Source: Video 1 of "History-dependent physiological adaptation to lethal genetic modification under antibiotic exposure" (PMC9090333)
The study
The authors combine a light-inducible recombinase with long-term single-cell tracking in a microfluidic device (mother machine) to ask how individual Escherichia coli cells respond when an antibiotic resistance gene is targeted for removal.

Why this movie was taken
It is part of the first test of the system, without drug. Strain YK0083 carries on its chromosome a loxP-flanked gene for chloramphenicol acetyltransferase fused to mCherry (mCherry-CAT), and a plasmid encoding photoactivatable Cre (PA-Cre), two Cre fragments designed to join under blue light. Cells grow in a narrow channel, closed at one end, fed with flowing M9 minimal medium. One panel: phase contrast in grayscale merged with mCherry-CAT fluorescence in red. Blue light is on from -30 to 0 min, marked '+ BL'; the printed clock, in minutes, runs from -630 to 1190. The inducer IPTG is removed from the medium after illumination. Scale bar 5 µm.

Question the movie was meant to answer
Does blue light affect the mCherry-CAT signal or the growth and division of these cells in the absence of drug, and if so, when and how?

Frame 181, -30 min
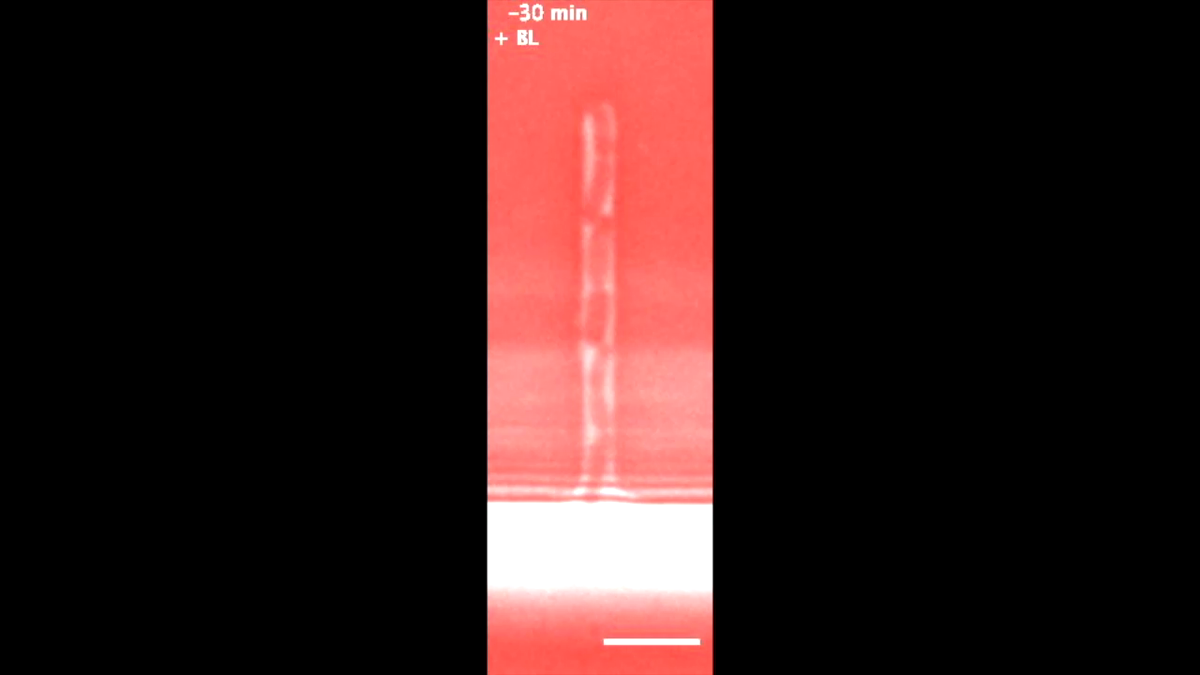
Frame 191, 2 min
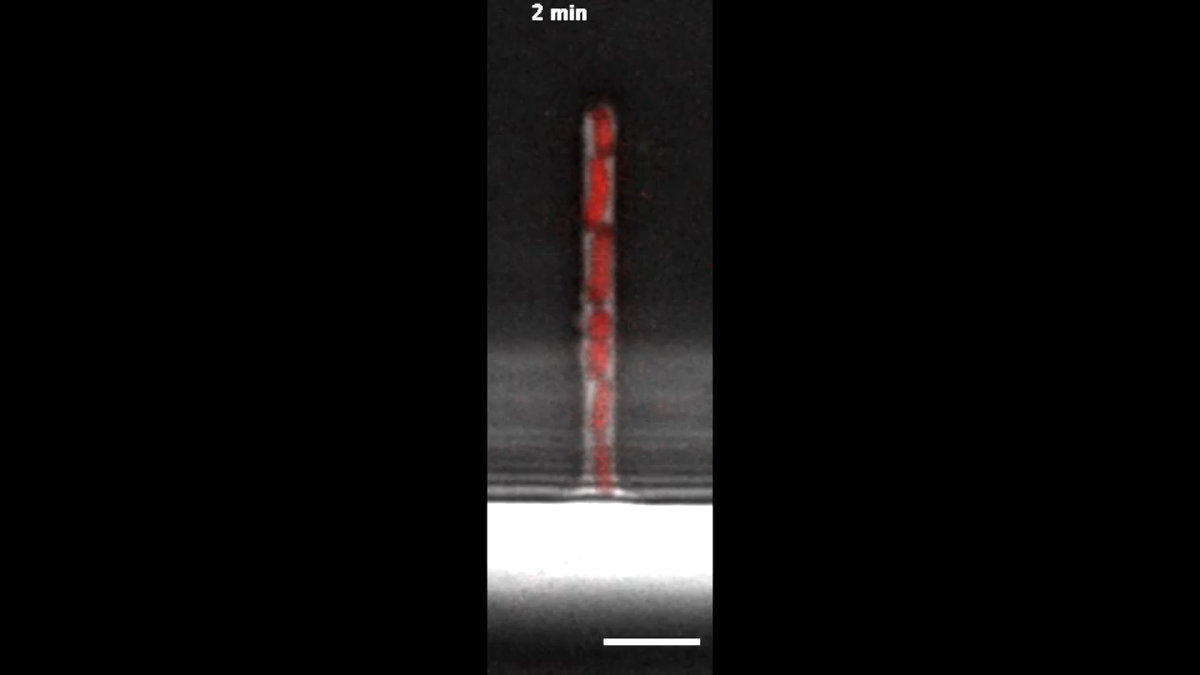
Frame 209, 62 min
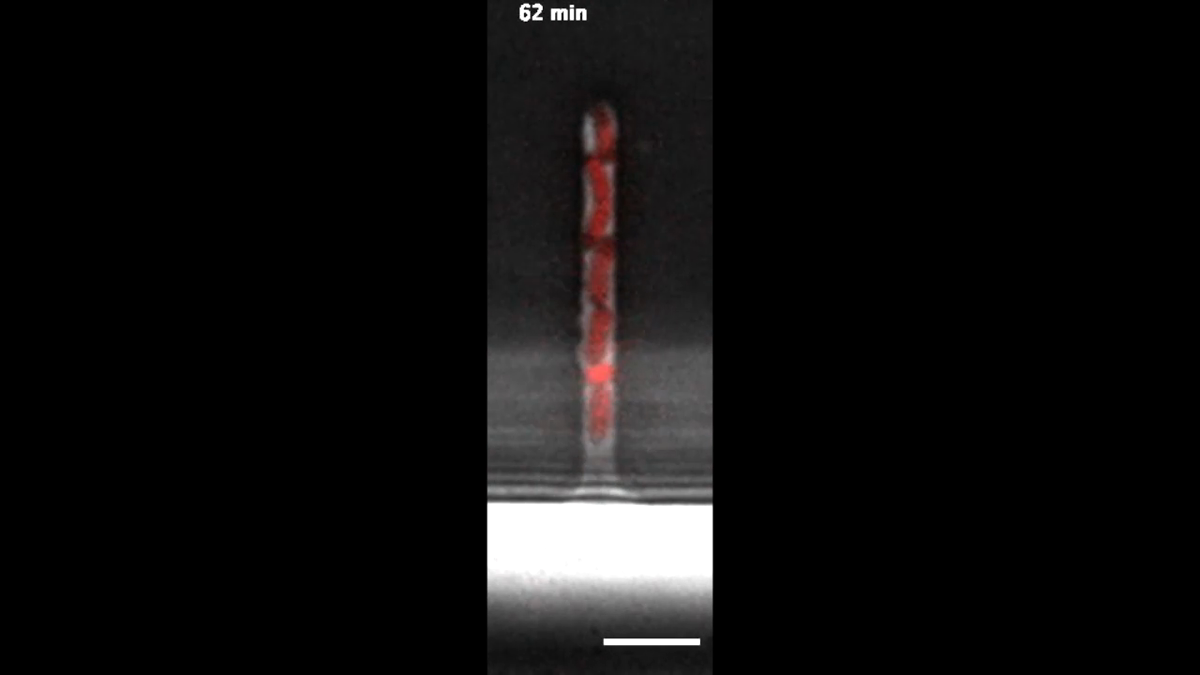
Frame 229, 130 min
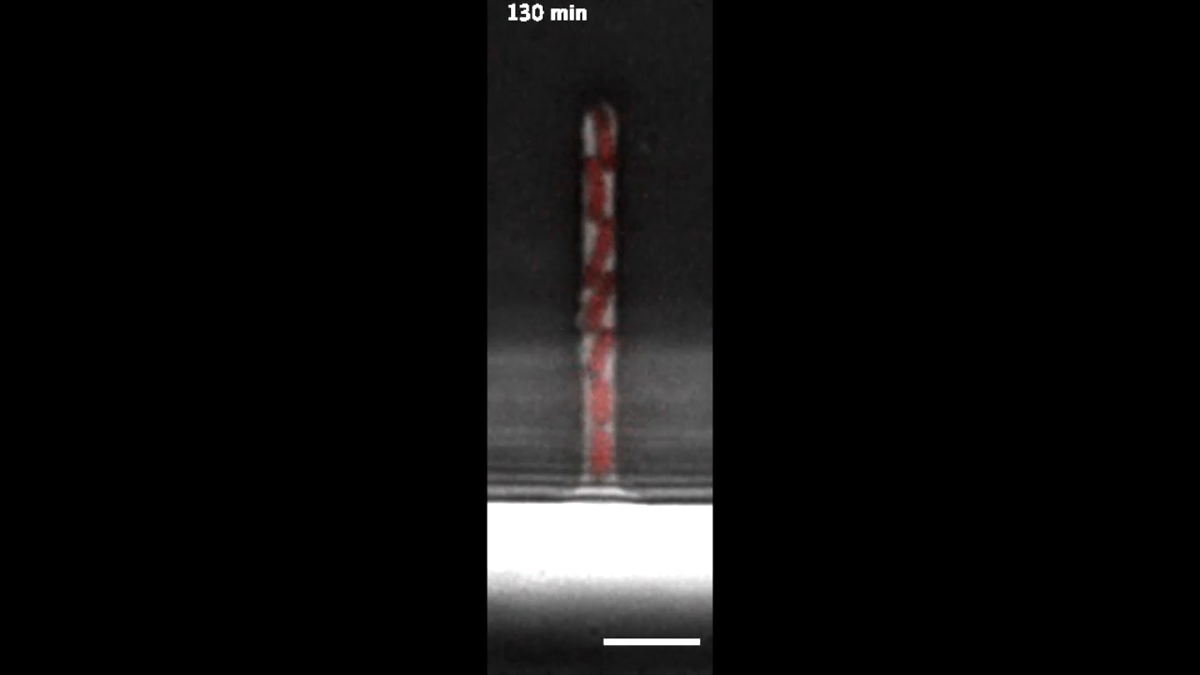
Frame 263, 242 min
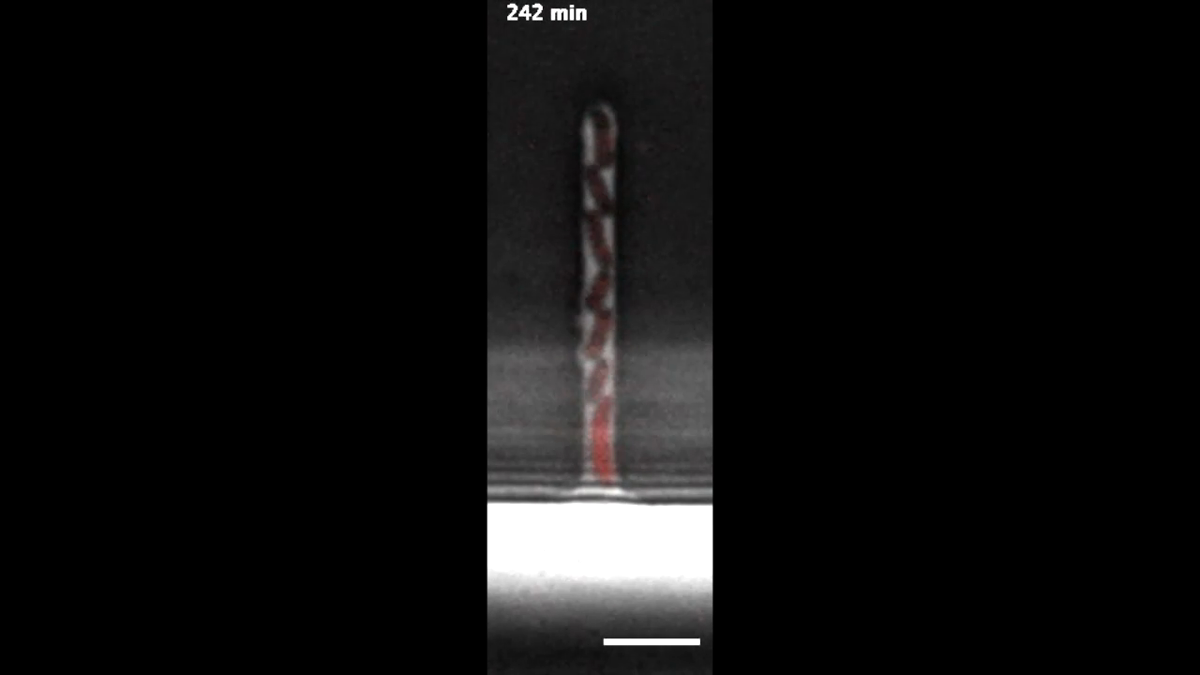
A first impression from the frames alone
One outer lineage stays strongly labelled through growth and division while adjacent cells fade. Seen: a bright cell lies beside dim cells on its outer side at 166 to 194 min. It gives two daughters of about its own length by 222 without dimming, and one daughter remains clearly brighter than all inner cells at 242 and 254 min before leaving. Cells later in the same position (302 min) are much dimmer, so position alone does not explain it. Inference: this lineage kept at least one intact mcherry-cat copy and kept making the protein. A growing cell can carry several copies of the locus, so a partly excised mother could also segregate bright and dark descendants; whether the dim neighbours are close relatives has not been traced. Such escape cells in the same light and medium are a natural internal control, and would be missed because the channel discards them.

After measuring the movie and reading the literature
Two neighbouring bacteria, only one keeps its label
In one channel, after blue light meant to cut out a fluorescently tagged gene, one bacterium near the mouth built up red protein as it grew and divided, while its neighbour, probably its sister, faded as it grew.

The test that would prove the mechanism cannot be run here: no locus label, PCR or raw fluorescence exists for these cells, and the sister split rests on one pedigree in one channel.

Within that limit the observation is real. From about 150 min a bright cell, B, sits beside a fading outer neighbour, D. Between 146 and 174 min D lengthens while its total red falls, so it is diluting old protein. In the same frames the B-to-D ratio of total red rises by 0.85 log units per hour (0.44 to 1.32). B's total goes on rising until it divides at about 226-230 min. Its place does not explain this: the same strip is dim before B arrives, bright while B is there and very dim at 300 min.

Several measurements limit the story. B's ancestors dimmed about twofold between 14 and 150 min. From 98 to 142 min B's total was as flat as D's, and D held slightly more red. B's outline also jumps between 178 and 182 min, too fast for growth, so the raw threefold rise is probably nearer 2.5-fold; B's total still rises on either side of that step. And B is not the only escape: a bright pair, P and P2, lies outside D.

Tracing backwards, B and D probably come from one cell, C1, dividing at about 95-110 min. C1 and its sister C2, the source of P and P2, came from a cell that divided at 10-14 min, just after the light. Red totals roughly balance across these divisions, but septa are faint. If the pedigree is right, the mother of a deleted and a non-deleted cell was born after the light. She may have carried cut and uncut copies of the locus. Cutting in the dark is an alternative I cannot exclude, and D's similarity to B until 142 min fits it as well.

Video 2 repeats the basic pattern, a bright cell among faded ones, but not the sister test, which was not attempted there.

The source paper reports fluorescence loss in only 50 of 200 lineages and plots stable non-deleted ones, so retention is expected. I found no discussion of mixed cells or sisters. Asymmetric inheritance through multiple chromosome copies is already shown in E. coli with single-cell imaging (PMC5839593). What is left as new is one possible instance with light-induced Cre. A labelled locus and sister scoring in many channels would settle it.

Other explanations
Late excision in C1 or D by residual or leaky PA-Cre after the light. For: D matches B until about 142 min; about 9-10% of batch colonies are non-fluorescent without light; the authors remove IPTG 'to avoid unintended gene deletion'. Against: IPTG was removed. The movie cannot separate it from a mixed mother. About 0.3.
Pedigree error: B and D come from different lit cells, one cut and one not. For: faint septa, and a cell standing on end at 34-74 min just outside C2. Against: continuous inner border and balanced totals. About 0.25.
Expression noise without gene loss in D. For: cells differed before light and B's own signal paused. Against: D's total falls while it lengthens. About 0.05.
Position, focus or display: against, same-strip values. Below 0.03.
Bleaching under uniform exposure cannot make neighbours diverge, but may add to D's negative slope.

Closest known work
Nearest, PMC5839593 (Sun et al. 2018; passages read): after recombineering, single-cell imaging of E. coli shows fully, transiently and non-fluorescent lineages from one cell, because only some genome copies were modified; inherited protein is diluted. Same: asymmetric inheritance of a genetic change among relatives. Left as new here: only a possible instance with light-induced Cre deletion, in one mother-machine pedigree.
PMC10262074 (opened): same authors' PA-Cre protocol; deleted and non-deleted cells coexist at intermediate doses; colony counts only.
PMC9950086 (passages read): light-induced Cre switching on resistance in E. coli with single-cell time-lapse; no sister split in the passages read.
PMC7307788 (abstract from search only): models of phenotypic delay.
PMC9090333 (source, opened): non-deleted lineages plotted; no sister analysis found.

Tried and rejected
Position or focus near the mouth. Red clipping in the main movie. Duplicate frames. The bright round spot at 34-74 min as B's source: it lies outside C2 and becomes a rod at 78 min. A quantitative Video 2 pedigree: grayscale clips in places and sampling is coarse. The raw threefold rise of B as a firm figure: it includes the 178-182 min boundary step. My frame clock is about 4 min late after about frame 260; the fits end before that.

